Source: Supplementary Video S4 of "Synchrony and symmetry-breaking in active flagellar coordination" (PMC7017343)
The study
The author compares how single-celled algae with 2, 4, 8 or 16 flagella coordinate them, using high-speed imaging of freely swimming cells and of cells held on micropipettes. Flagella are followed one by one, using the distance from flagellum tip to cell centre as a proxy for beat phase.

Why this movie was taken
It is an example of a free-swimming cell filmed finely enough to see individual flagella. It shows one cell of Carteria crucifera, a green alga with four flagella, with no treatment described. Single greyscale panel; no fluorescent marker is mentioned, and the image looks like transmitted light. The cell swims in three dimensions and turns about its axis, so flagella can go out of focus. The printed clock runs from 0 to 898 ms over 450 frames (about 2 ms per frame). The black bar is a scale bar; its length is not given in the available text.

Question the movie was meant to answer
How do the four flagella move relative to one another over the recording, and how does the cell body move?

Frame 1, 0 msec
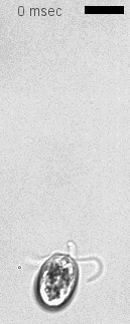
This is a single Carteria crucifera cell, a walled green alga that pulls itself through water with four flagella rooted at its anterior end. Each flagellum is a microtubule axoneme bent by dynein motors. It typically pulls rearward in an extended power stroke, then folds back close to the body in a recovery stroke. At this scale viscosity dominates and the cell cannot coast, so body motion directly reflects the summed flagellar forces. Work on related algae shows that contractile fibres linking the basal bodies help set the relative timing of the flagella, producing distinct gaits in quadriflagellates. The movie asks which phase pattern this cell uses and how the body advances and turns.

The cell already has its flagella in different shapes, so they are probably not all at the same phase. One reaches out sideways and hooks back toward the rear, one makes a tight loop ahead of the apex, and at least one extends from the opposite side, blurred because it lies out of the focal plane. The fourth cannot be identified securely. The oval body, its granular interior probably mostly chloroplast, points its flagellated end along the open field. A single frame cannot separate power from recovery strokes, nor confirm swimming.

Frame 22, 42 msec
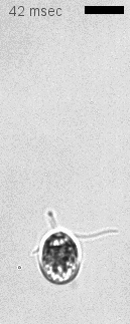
The cell is swimming flagella-first, and it runs through roughly two beat cycles while advancing a bit under half a body length. One lateral flagellum shows the cycle: it reaches out hooked, sweeps rearward nearly straight (power stroke), folds into a loop against the body (recovery), then repeats at intervals of about 20 to 22 ms, or roughly 45 to 50 beats per second.

The opposite flagellum repeats at a similar rate but is offset. It loops when its partner trails rearward, around 8 and 28 ms, and reaches out when its partner loops, around 14 and 36 ms. That staggering recurs, arguing for coupling, probably through basal-body fibres, and against a synchronous breaststroke. A sequential gallop would fit, but the axial flagella are too foreshortened to order all four.

Staggered strokes may smooth propulsion. The body straightens from its earlier tilt, and its changing internal pattern suggests rolling or pitching, without proving a full turn.

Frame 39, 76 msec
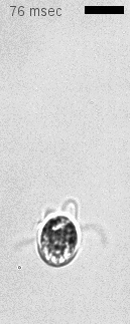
The cell keeps the same staggered rhythm and continues flagella-first, advancing about a third of a body length. The sharpest lateral flagellum extends at 42 ms, trails rearward at 48 and loops at 54, then repeats these shapes at 64, 70 and 76, a beat of about 20 to 22 ms.

From 54 to 76 ms all four flagella can be told apart: two sharp and two blurred, so the pairs lie at different depths. They sweep past the flanks in turn: the blurred one opposite the sharpest flagellum at about 55 ms, the blurred one on its own side at about 58, the sharpest itself at about 66, the second sharp one at about 72, and the first blurred one again by about 76. If each pair occupies one face of the cell, the stroke passes from neighbour to neighbour around the apex, which is a rotary gallop rather than two pairs stroking in unison. The steps are uneven, roughly 3 to 8 ms, so the phases are not exact quarters of a cycle.

The body leans one way, then the other, as expected when unequal instantaneous forces rock it. Its bright anterior structure turns oblique, and the flagellum that stood at the apex at 42 ms has become the second sharp lateral one by 70, so the cell is probably rolling.

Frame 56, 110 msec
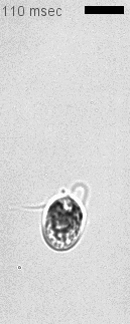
The cell keeps its staggered rhythm, and the rocking of its body can now be tied to individual strokes. As the cell rolls, the sharpest lateral flagellum is now the one that was second in the last sequence, on the other side. It reaches out at 88 ms, sweeps straight at 92, folds against the body at 98, reaches again at 104 and sweeps at 110, a cycle of about 18 to 19 ms. Its former leader hooks outward at 82 and is extended by 88, about 5 ms ahead of it. The blurred flagellum opposite loops at 92 and 110 and strokes at 98, about 5 ms behind. This keeps the neighbour-to-neighbour order of a gallop, though the fourth flagellum is seen only trailing at 80 to 84 ms.

When the sharp flagellum sweeps (92 and 110 ms), the apex leans away from it; the body straightens at 98 as the opposite one strokes. This fits the unbalanced thrust expected without inertia. The cell advances about a third of a body length, while its bright anterior structure swings toward the long axis and an internal arc appears, in keeping with continued slow roll.

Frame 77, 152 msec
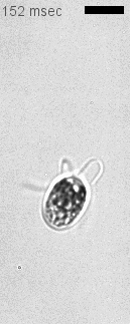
The cell probably rolls about its long axis while keeping its staggered beat. The flagellum on the originally sharp side blurs from 124 ms, while the opposite one sharpens by 132, as expected if rotation carries one out of the focal plane and the other into it. The bright anterior structure also resolves into two spots and shifts toward one flank, and the internal arc gives way to scattered granules. Some pitch could contribute, and a different flagellum may now occupy each side.

The half-cycle offset persists: one side sweeps as the other loops at 110, 132 and 152 ms, giving a beat of about 20 to 22 ms, so the faster cycle suggested earlier was probably sampling variation. A third flagellum rises ahead of the apex at 116 and loops there at 138, each time while a lateral one is extended, consistent with a gallop-like sequence.

The cell advances about 0.4 body lengths. Its apex again leans away from the sweeping flagellum at 132 and 152, but recovers less fully at 144 than at 124, probably reflecting a gradual heading change.

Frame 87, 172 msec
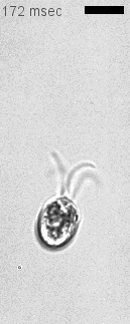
The cell abruptly abandons forward swimming and backs away posterior-first, in what looks like a shock response. The body barely moves at 152 to 156 ms, starts to retreat by about 158 to 162, then accelerates. By 172 it has lost roughly 0.4 body lengths, and its fastest backward motion is several times its earlier forward speed.

The flagella change first. One ahead of the apex uncurls from a loop at 152 into a forward extension by 162, without sweeping rearward. The lateral flagellum sweeps until about 162, then is drawn up around the apex. At 172 three flagella project forward together in gentle curves, so the staggered gallop has broken down; the fourth is not clear.

In Chlamydomonas, calcium entry into flagella switches the stroke to forward-directed undulations that push the cell backward. A similar switch is probable here, but neither calcium nor travelling waves are shown, and the trigger is unknown and could be spontaneous. The rear's darkening rim suggests simultaneous pitch or a depth change.

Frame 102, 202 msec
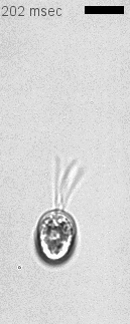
The cell's backing away ends quickly and it comes to rest with its flagella held forward, nearly motionless. It retreats by roughly a quarter of a body length, about half of that by 176 ms, then slows and has almost stopped by about 190 ms. Without inertia, this stop means the flagella have ceased producing net thrust.

Their shapes agree. One flagellum arched at 172 ms becomes hooked near its tip at 182, probably a last bend running out along it, and straightens by 188. A blurred fourth flagellum shows beside the others at 176 to 182, then probably overlaps the bundle. From 192 to 202 ms the three visible flagella barely change, although a beat of about 20 ms should have carried them through half a cycle.

The body straightens and its interior shifts until about 192 ms, so turning fades too. The reversal is therefore a brief push into a pause, so the earlier comparison with Chlamydomonas's sustained backward swimming looks weaker. Perhaps the axonemes' dyneins are being held inactive; calcium remains a guess.

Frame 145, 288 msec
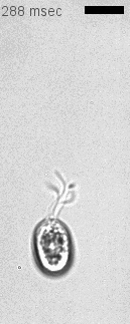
The cell's pause ends, and it begins to back away again, slowly, as its flagella restart ahead of the body. The flagella stay nearly straight at 216 ms, first bend at about 222 to 224, and by 236 beat rhythmically, rocking the apex every 14 to 16 ms. The body hardly moves until about 244, then retreats by a little under 0.2 body lengths by 288 ms, far slower than the first backward burst and slower than its earlier forward swimming.

In these cycles the bends run outward from base to tip: a bend near the base at 236 ms has moved well out by 242, and others follow it from about 252 and 268. Waves leaving the cell in front of it push it backward, and no flagellum sweeps rearward alongside the body. This supports the comparison with Chlamydomonas reversal that I weakened in the last note. The axonemal dyneins were only briefly quiescent, and they restart in the undulating waveform and at a faster rhythm than the forward stroke of about 20 ms. All four flagella share the rhythm, although their curvatures differ and they often cross.

The interior pattern shifts and the body looks slightly longer by 288, so the cell is probably pitching, perhaps with some roll.

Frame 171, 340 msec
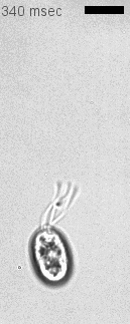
The cell has settled into sustained, slow backward swimming, with its flagella bending rhythmically ahead of the body. It retreats by about 0.15 body lengths in 52 ms, roughly a third of its earlier forward speed, and no flagellum sweeps back alongside the body.

The bundle slants to one side at 288, 306, 322 and 340 ms and arches toward the other at 296, 314 and 332, a cycle of about 17 ms, or roughly 60 per second, against about 50 for the forward stroke. The apex swings opposite to the bundle each time, as expected if lateral forces on the flagella rock the body. This rocking grows slightly, to about 25 degrees from side to side, which suggests the flagella's side forces add up more than in the staggered gait. They are probably closer to in phase, although their curvatures differ and one often splits from the rest.

Bends still travel from base to tip, for example moving outward from 336 to 340 ms, as in the symmetrical waves of Chlamydomonas reversal. That such fast waves yield so little retreat suggests they drive the body less effectively than the power strokes do. The slowly rearranging interior suggests continued roll.

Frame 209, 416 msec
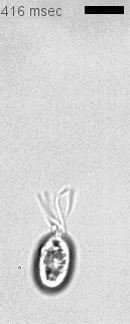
The cell's backward swimming is fading as its flagella slow their beat and stop bending as one bundle. It retreats by only about 0.1 body lengths in 76 ms, about half the rate of the previous interval.

The rocking cycle lengthens from about 17 ms to 18, then 22, then 26 ms by 418, so the axonemes are beating progressively more slowly. At 340 and 352 ms the four flagella still curve largely together and the body tilts strongly one way, then the other. By 366 one flagellum diverges sideways, at 378 they cross, and at 390 they bow apart. By 404 to 416 they form two groups, probably pairs, with different curvatures. Rocking falls to about half from 380 ms, as expected if lateral forces now partly cancel. The near-in-phase coordination suggested earlier was therefore transient.

Bends continue to run from base to tip, so the reversal waveform persists while its rhythm and coordination decay. Falling calcium or altered basal-body coupling could explain this, but neither is shown. No flagellum sweeps rearward beside the body. The interior rearranges until about 390 ms, then changes little, so rolling or pitching has probably slowed too.

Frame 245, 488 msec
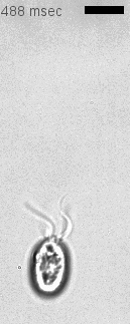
The cell's backward swimming runs out, leaving it nearly stalled while its flagella keep bending and begin to spread apart. It retreats by only about 0.07 to 0.08 body lengths, almost all before about 460 ms, and then barely moves. This differs from the earlier pause, when the flagella were held still: here the axonemal dyneins are evidently active, but their forces produce little net thrust along the body axis.

The flagella form two loose groups at 440 ms, lean and cross to one side at 452, and stand nearly parallel at 464. By 476 they splay widely, and at 488 both sides carry strong S-bends. Coordination is therefore loose and changeable, and the apex tilts at 476 as the flagella spread, probably from unbalanced lateral forces.

The wider spread could mark a shift out of the reversal waveform, perhaps as calcium falls, but no rearward sweep or forward advance is visible yet. The interior pattern is largely preserved, so roll is slight.

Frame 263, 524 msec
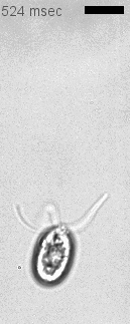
The cell turns from backing away to moving forward, as its flagella open out from the forward bundle. The body hardly shifts until about 506 ms, then advances flagella-first by roughly 0.2 body lengths, fastest between 512 and 518 ms. This supports the return to forward swimming that I had left open.

The forward push coincides with one flagellum swinging from ahead of the apex at 512 ms to a curved lateral position by 518. The body swings upright and then tilts away from it, as expected for a power-stroke-like pull on one side, though the sweep has not reached alongside the body. The opposite flagellum extends diagonally by 506 ms and then barely changes shape, while another loops at the apex. Individual axonemes are therefore probably leaving the reversal waveform at different times, perhaps as calcium falls, which is not shown. No repeating cycle is visible yet, so the gallop cannot be said to have resumed.

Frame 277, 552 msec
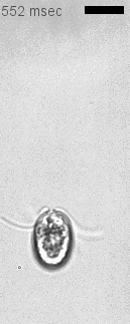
The cell resumes flagella-first swimming in pulses, driven mainly by the flagella ahead of its apex, while the two lateral flagella lag behind. An apical flagellum loops at 524 ms, lies low by 534, rears into a loop again by 538 to 542, and is low once more at 552, a cycle of about 18 ms. A second small loop joins it at 542. The body advances about 0.25 body lengths, mostly around 528 to 534 and 542 to 552 ms, nearly stalling as the loop re-forms. This fits alternating power and recovery strokes, with the power stroke probably angled out of the focal plane.

The lateral flagella only sink slowly from forward to sideways and completed no beat in 28 ms, so the one-sided power stroke suggested earlier looks at best incomplete. The axonemes therefore probably recover unequally, and the gallop has not returned. The body straightens, and its rearranging interior suggests renewed roll or pitch.

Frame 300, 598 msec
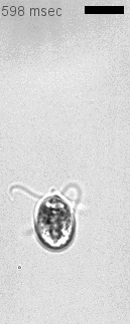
The cell shifts from jerky, near-synchronous strokes back toward its staggered forward gait. At 560 ms flagella on both sides loop ahead of the apex, at 568 both sides reach out, and by 576 to 580 loops have re-formed on both sides. Loops therefore recur about every 18 ms. From 582 the sides differ: one reaches out as the other loops, the other reaches out while a new loop forms opposite at 590, and by 598 the first arrangement has returned, though not necessarily with the same flagella.

Blurred flagella trail rearward beside the body at 590 and 598, so the two lagging axonemes have rejoined the power-recovery cycle. The gallop-like offset may be re-forming through basal-body fibres, but the four-flagellum order is unresolved here.

The cell gains about 0.3 body lengths, very unevenly. It slips back slightly at 556 to 564 ms and again at 574 to 582, each time as several flagella loop forward together, and lunges ahead at 564 to 574 and 582 to 590 as they stroke. Without inertia, recovering several flagella at once gives back part of each stroke's gain, which shows what staggering avoids. Its rearranging interior and thinning dark rim suggest roll, pitch or a depth change.

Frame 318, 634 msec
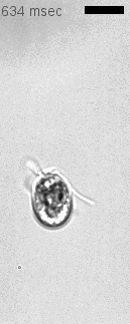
The cell has regained its staggered forward gait at close to its speed before the reversal, advancing nearly 0.4 body lengths in 36 ms. One lateral flagellum reaches out hooked while the opposite one loops at 598 ms, and the same pairing returns at 616. The latter then sweeps rearward at 610 and again at 634. These repeats suggest a beat of roughly 18 to 23 ms, close to the rate before the reversal.

A third flagellum rises ahead of the apex at 604 and 628, while both lateral ones are extended. At least three phases are therefore represented, which fits a gallop re-formed through basal-body coupling, although the fourth flagellum remains unplaced.

Progress is still pulsed, fastest at 604 to 610 and 628 to 634 as one lateral flagellum sweeps, but without backward slips. The apex leans away from that flagellum at 610 and 634 and is straighter at 622. A dark granule becoming distinct on one flank suggests renewed roll.

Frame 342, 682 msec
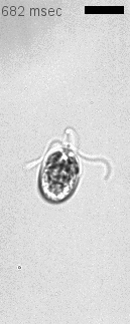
The cell now swims forward steadily, gaining about 0.45 body lengths in 48 ms, which matches its speed before the reversal. It no longer slips or stalls, so the flagella are again sharing the work across the cycle.

All four flagella can again be ordered, two blurred and two sharp. One blurred flagellum sweeps past the flank at about 642 ms, its blurred counterpart on the other side at about 648, the sharper one on that same side at about 651, and the sharp one opposite at about 658. The first side then strokes again at about 660, so one round takes 18 to 20 ms. This is the same neighbour-to-neighbour succession around the apex as before the reversal, again with uneven steps. The rotary gallop has therefore been rebuilt in the same order, probably because the basal apparatus that links the flagella is unchanged by the reversal.

The apex leans away from the extended side at 658 and 682 and straightens between, so the stroke-linked rocking persists. The dark granule moves from the cell's face to its edge by 658 and then stays there, suggesting a partial roll. It may be the eyespot, whose sweep during rolling supports light steering in related algae, but this is a guess.

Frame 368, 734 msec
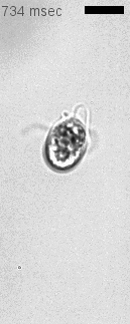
The cell keeps cruising forward in its staggered gait, gaining about half a body length in 52 ms with no slip or stall, so full forward propulsion has held since the reversal. A flagellum on one side reaches out hooked at 690 ms, while one opposite sweeps rearward. Similar rearward strokes on that opposite side recur at 708 and 726, with loops at 716 and 734. A third flagellum stands at the apex at 682, 700 and 716. The repeats suggest a beat near 18 ms, though sampling is coarse. At 734 parts of probably all four flagella are visible in different shapes, which fits a gallop without giving its order.

The body rocks with this rhythm, upright at each rearward stroke and leaning toward that side between strokes, as unbalanced thrust predicts. The bright anterior notch, probably the mouth of a cup-shaped chloroplast, shifts toward one flank after 708, suggesting roll. The dark granule becomes hard to follow, so its identity as the eyespot remains untested.

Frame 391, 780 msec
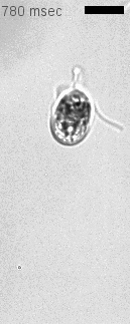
The cell holds its staggered forward gait, and flagellar shapes recur here after about 20 to 21 ms. One lateral flagellum is hooked at about 753 and 773 ms, sweeps outward and rearward at 756 and 778, and trails beside the body at 764. The opposite flagellum is already extended at 750 and 771 and folded at 756 and 778, so it runs ahead by about a quarter of a cycle. A third loops at the apex when the first sweeps. All four can be seen in different postures at 742, supporting a sequential gallop, though identities are not secure throughout. The 18 ms suggested in the last note was therefore slightly short, and the beat is at its pre-reversal rate of about 50 per second.

The body gains about 0.45 body lengths, slowing briefly at 756 to 764 ms while straightening. A round bright inclusion, possibly the pyrenoid, comes into view posteriorly by 772, and one flagellum stands at the apex by 776 where another had been leaning aside, suggesting continued roll.

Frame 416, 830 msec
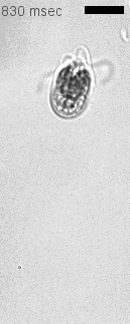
The cell cruises on at an unchanged pace, about 0.45 body lengths in 50 ms, with four separate phases visible. At 796 ms one flagellum loops at the apex, one reaches out sideways, one trails rearward on that same side and one sweeps back opposite. The sharper lateral flagellum extends at 797, lies back by 804, reaches out hooked at 814 and sweeps at 820, a cycle of about 20 to 22 ms.

The order of all four is clear from 812 to 834 ms. The two blurred flagella pass the flanks first, at about 812 on one side and 814 on the other. The sharp flagellum on the second side follows at about 820, its sharp partner opposite at about 826, and the blurred pair again at about 832 and 834. The stroke thus passes around the apex from neighbour to neighbour in the same sequence as before, with the two blurred flagella closest in phase, so spacing is uneven.

The apex leans at 796 and straightens by 804 and 822, as stroke-linked rocking continues. The flagellum that stood upright at the apex at 780 has become the sharp lateral one opposite by 820, which shows the cell rolling by part of a turn. The round inclusion disappears after 788, so calling it the pyrenoid is now less secure. A curved structure ahead may be another cell's flagellum.

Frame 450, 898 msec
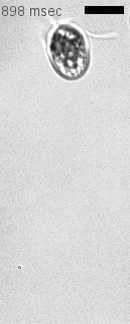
The cell ends the recording in steady forward swimming, gaining about 0.65 body lengths in 68 ms, an unchanged pace. Two sharp flagella on opposite sides alternate: one reaches out hooked at 842 ms and lies extended at 846, 865 and 886, while the other reaches out at 851 and is extended at 855, 875 and 897. Each repeats in about 20 to 21 ms, the pre-reversal rate, half a cycle apart. A third flagellum rises in a loop at the apex at 852 and 870, so its stroke falls after the second lateral one and before the first. The quarter-cycle lag in the last note involved neighbouring flagella, whereas these two are opposite partners, as a rotary gallop predicts. The fourth is hidden too often to place here.

The apex leans away from the extended flagellum at 876 and 898 and straightens at 886, so unequal thrust still rocks the body. The apical flagellum again leans aside as the cell rolls. A dark granule appears at one anterior flank by 864 and broadens onto the face by 898, supporting slow roll and making an eyespot more plausible, though unproven. A rounded dark edge nearby is probably another cell, with no visible effect on this one's gait.

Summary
This Carteria crucifera cell swims by rowing four flagella. Without inertia, its body motion follows their summed force at each instant. From 0 to about 152 ms it swam flagella-first with staggered power and recovery strokes near 50 per second, gaining roughly 1.4 body lengths while rocking and rolling. At 152 to 172 ms the flagella swung forward and the cell backed away sharply, at up to about five times its forward speed. From about 190 to 216 ms they were held nearly still and the cell stopped. Bending resumed by about 224 ms, and from 236 to 352 ms bends ran from base to tip in a shared rhythm of about 16 to 17 ms while the cell reversed slowly. That rhythm then slowed past 20 ms and lost coordination, and the cell stalled by about 460 to 506 ms. Forward motion restarted in jerks from about 506 to 512 ms, and the staggered gait returned by about 600 to 634 ms. The cell then cruised at nine to ten body lengths per second to the end. A calcium-driven switch is plausible, since in Chlamydomonas the calcium channel CAV2 controls the change from asymmetric to symmetric beating (PMC11621555), but it was not shown here.

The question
The movie largely answers it. Body motion is clear: forward, abrupt retreat (172 ms), stop, slow retreat, stall (488 ms), then sustained forward swimming (634 to 898 ms), with stroke-linked rocking. Rolling is supported by internal features, changing focus and the drift of successive flagella from one flank over the apex to the other. A new flagellum stands upright at the apex about every 80 to 95 ms, and if each is the next of four evenly placed flagella, one turn takes about a third of a second. During forward swimming each flagellum beats about every 20 ms, and opposite flagella are about half a cycle apart. Where all four can be followed (54 to 76, 642 to 660 and 812 to 834 ms), the stroke passes from neighbour to neighbour around the apex in the same order each time, with uneven steps. This fits a rotary gallop, both before and after the reversal, and excludes steady four-flagellum synchrony. The handedness is not known, because the image does not show which pair is nearer. Relative motion is not fixed: it changes during reversal, when all four project ahead, and during restart.

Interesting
First, the cell stopped with its flagella extended, between fast and slow reversal. An octoflagellate alga also has distinct runs, shocks with beat reversal and quiescent stops, but its stops usually lead through a shock into a run (PMC7616082), whereas here the stop followed a shock-like retreat and led into slow reversal. It could be a distinct quiescent state, or an intermediate in switching waveforms. The pause is clear; its mechanism is unknown. Tip tracking during many events, with calcium imaging or altered external calcium, would test it.

Second, coordination appeared to rebuild in steps: lateral flagella lagged at 524 to 552 ms, both sides moved nearly together at 560 to 580 ms with a small backward slip in each recovery, then staggering returned in its earlier order. The axonemes may recover unequally before basal-body coupling restores the gait. I am moderately confident, from one event. Phase tracking of all four flagella in pipette-held cells, with the basal fibres perturbed, would test it.

Third, the reversal had no visible trigger. It could be spontaneous, giving run-stop-run reorientation, or a response to contact or light. Little can be concluded from one event; heading before and after also changed little in this view. Long three-dimensional tracks of isolated cells in controlled light would give reversal rates and turning angles.

